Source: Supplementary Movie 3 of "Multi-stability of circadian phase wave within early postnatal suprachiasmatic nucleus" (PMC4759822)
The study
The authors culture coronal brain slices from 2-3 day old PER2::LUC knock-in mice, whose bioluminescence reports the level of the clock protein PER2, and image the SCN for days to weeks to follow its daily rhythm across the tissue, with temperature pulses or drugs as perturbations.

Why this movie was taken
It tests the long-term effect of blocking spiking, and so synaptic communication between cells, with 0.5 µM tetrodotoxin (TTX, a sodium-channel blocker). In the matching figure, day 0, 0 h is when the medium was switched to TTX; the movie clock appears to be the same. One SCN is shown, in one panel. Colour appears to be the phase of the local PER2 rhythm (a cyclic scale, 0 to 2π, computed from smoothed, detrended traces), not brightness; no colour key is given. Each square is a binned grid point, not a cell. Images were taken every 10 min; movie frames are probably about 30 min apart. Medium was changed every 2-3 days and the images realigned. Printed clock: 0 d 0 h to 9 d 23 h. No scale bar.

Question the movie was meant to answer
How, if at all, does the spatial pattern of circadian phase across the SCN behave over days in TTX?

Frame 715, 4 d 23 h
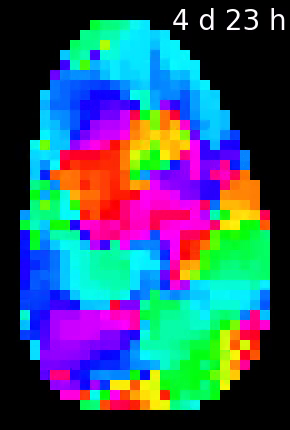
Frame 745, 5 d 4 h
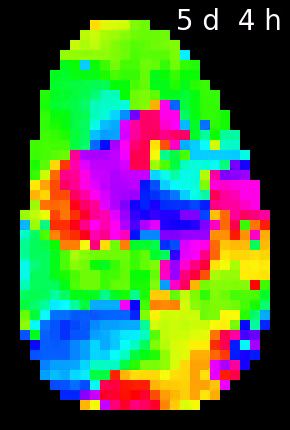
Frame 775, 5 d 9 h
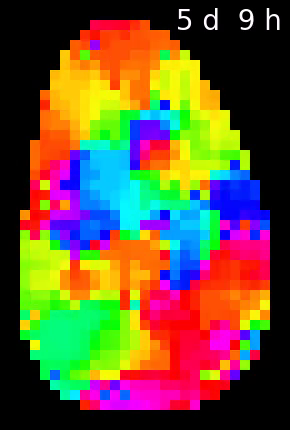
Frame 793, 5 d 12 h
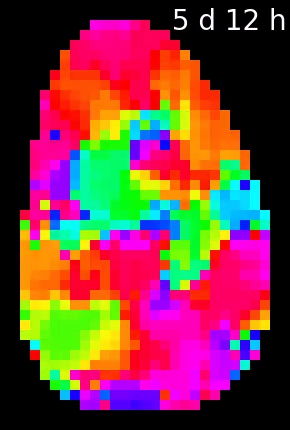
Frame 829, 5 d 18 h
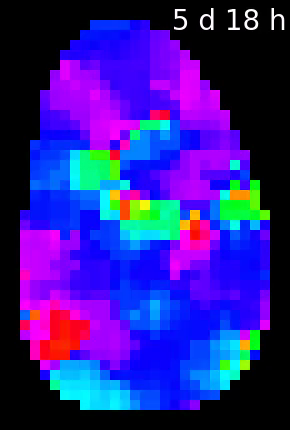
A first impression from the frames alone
The phase order inverts: the early regions of days 0-5 become the late regions of days 6-9, as if the margins were lapping the core. Seen: tip, opposite wide-end flank and the wedge below the core lead until about 4 d 23 h. They reach near antiphase with the core around day 5, and from 6 d 5 h they lag it (clear at 7 d 9 h and 7 d 14 h). The flank still lags at 9 d 10 h, while by 9 d 1 h the tip is only a few hours from the core. The notes mention reversal of core and tip, but not that several former leaders swap roles together. Inference: if the margins kept gaining, a lead passing 12 h would read as a lag, then shrink toward zero as a full lap completes. The late convergence would then be a lap with one extra margin cycle, not recovery of synchrony. The core's loss of phase at 5 d 18 h would be where the slip is hidden.

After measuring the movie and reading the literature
Early clock regions turn late under TTX
In one mouse brain-clock slice with electrical signalling blocked, outer regions that ran ahead of the centre for five days ran behind it afterwards, and the order flipped in an abrupt, messy slip near day 5.6 in which the beat of most central points cannot be counted reliably, so steady lapping by the edges is not shown.

Not tested, and decisive: raw PER2 amplitude and peak counts, and the times of medium exchange. The movie holds phase only, from one TTX slice.

The reader saw that the parts of the SCN that lead in early TTX become the parts that follow. This holds steadily for the tip: 2-8 h ahead of the core over days 0-4.5, near antiphase at day 5, 2-5 h behind from day 6 to 9. The flank lags by only 1-2 h around day 7, and the wedge loses its late role by day 7. A split by day 2 phase alone gives the same flip. The map correlation with day 2 goes from +0.74 (d4) to -0.50 (d6), but rotated or flipped maps do nearly as well (p=0.06), so only a centre-rim reversal is shown.

The proposed cause, margins steadily lapping the core, is only partly borne out. The slip does lie near d5.6, as the reader guessed, and 89 of 144 late core points lose a cycle; the other 55 jump forward. Threshold peak counts are two between d4.5 and d6.5 in 91 of 144 late core points and 32 of 34 tip points, and one in 44 core points. From d3 to d9 the core has more counted peaks than the tip, not fewer. Periods of days 1-4 predict no lap by day 9; the faster drift of days 4-5 predicts one, but with a 10.7 h lag at day 6 where 4.4 h is seen.

What is seen is an abrupt slip, with coherence rising from about 0.3 to above 0.7 in about 12 h. During it 111 of 144 late core points step backwards in phase, against 5 of 34 in the tip and none on day 1. That favours a weak core rhythm to which no cycle number can safely be given, the reader's own condition for refutation. A reset remains possible: points about 13 h late tended to delay and those about 9 h late to advance. But this fork weakens among the latest points, and my reset index also rises in S2 without a pulse at that time.

Medium exchange every 2-3 days could be the trigger, since TTX enlarges PER2 shifts caused by exchange in adult SCN. That is inference.

The lap reading fits Movie S2 better: around a temperature pulse 213 of 228 core points lose a cycle, against 13 of 228 in the margin.

The source plots the reversal in Fig. 4a,b but describes only growing fragmentation and bubbles.

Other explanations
1. Steady free-running lap (the reader's), ~15% as the main cause.
For: 89 of 144 late core points lose a cycle; 44 of 144 have one threshold-counted peak in d4.5-6.5 where all 34 tip points have two or three; tip lag shrinks from about 5 to 1.8 h by d9; with d4-5.25 periods (core 26.4, tip 22.8 h) simulation laps and ends near zero.
Against: 55 of 144 go the other way; 91 of 144 late core points have two peaks in d4.5-6.5, like 32 of 34 tip points; in d3-9 the late core has 7 or more peaks in 89 of 144 points, the tip in only 5 of 34, opposite to one extra margin peak; net phase crossings in d3-9 do not separate them (7 in 104 of 208 core and 18 of 34 tip points). That simulation gives -10.7 h at d6 where -4.4 is seen. Periods of d1-4 (24.1 vs 23.6 h) predict no lap by d9. Flank and wedge do not converge.

2. Weak or lost core rhythm (~45%, part of the best explanation).
For: 111 of 144 backward steps; regional core coherence down to 0.08; the deepest tissue-coherence minima (d5.1, 6.6, 7.6, 9.4) alternate with maxima about once a cycle, as distorted waveforms would give.
Against: the reversed order lasts days in patches; in a toy version of the authors' filter, luminescence steps on a weak core did not keep the reversal. Spatial mixing was not simulated.

3. Realignment or wrong colour decoding, <5%: direction checked on the colour bar; best shift match of d5 and d6 maps only r=0.23, which does not exclude a small shift.

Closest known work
Nearest: PMC6170461 (opened). Medium exchange in TTX-pretreated adult SCN gives larger PER2 shifts, and Bmal1 shifts near 180 degrees at CT12-18. Same: TTX and exchange. Differs: adult slices, 200 nM, no spatial reversal in the passages read. Left as new: only the centre-rim reversal in this one slice.

PMC4759822 (source, opened): same data; plots but does not describe the reversal; argues against a fixed phase order and shows pulses transforming waves.

PMC9203024 (opened in part): shares authors; phase disintegration over 10 days in TTX with local coherence kept; no reversal in the passages read.

PMC9578605 (opened in part): regions with different periods under forskolin in rat SCN; bears on the drift, not the slip.

PMC4489020 (abstract only): long days dissociate shell and core.

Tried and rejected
- Free run with d1-4 periods: no lap by d9.
- Free run with d4-5 periods: laps, but -10.7 h at d6 where -4.4 is seen.
- Luciferin-like steps through an approximate copy of the authors' filter: reversal not sustained.
- Reset index as proof of a reset: dropped, since it also rises in S2 well after its pulse and misses S1's first pulse.
- Fork tested at d5.35 only: repeated at d4.5-5.25 and three cut-offs, because some points had already slipped; weaker.
- Image shift: best r=0.23.
- Cycle counts from regional means: rejected where coherence nears zero ('core' 10.53, 'coreU' 9.60 cycles).
- Dating medium changes from frame-to-frame jumps: no sharp step, broad rises near d7.7 and d9.3-9.6.

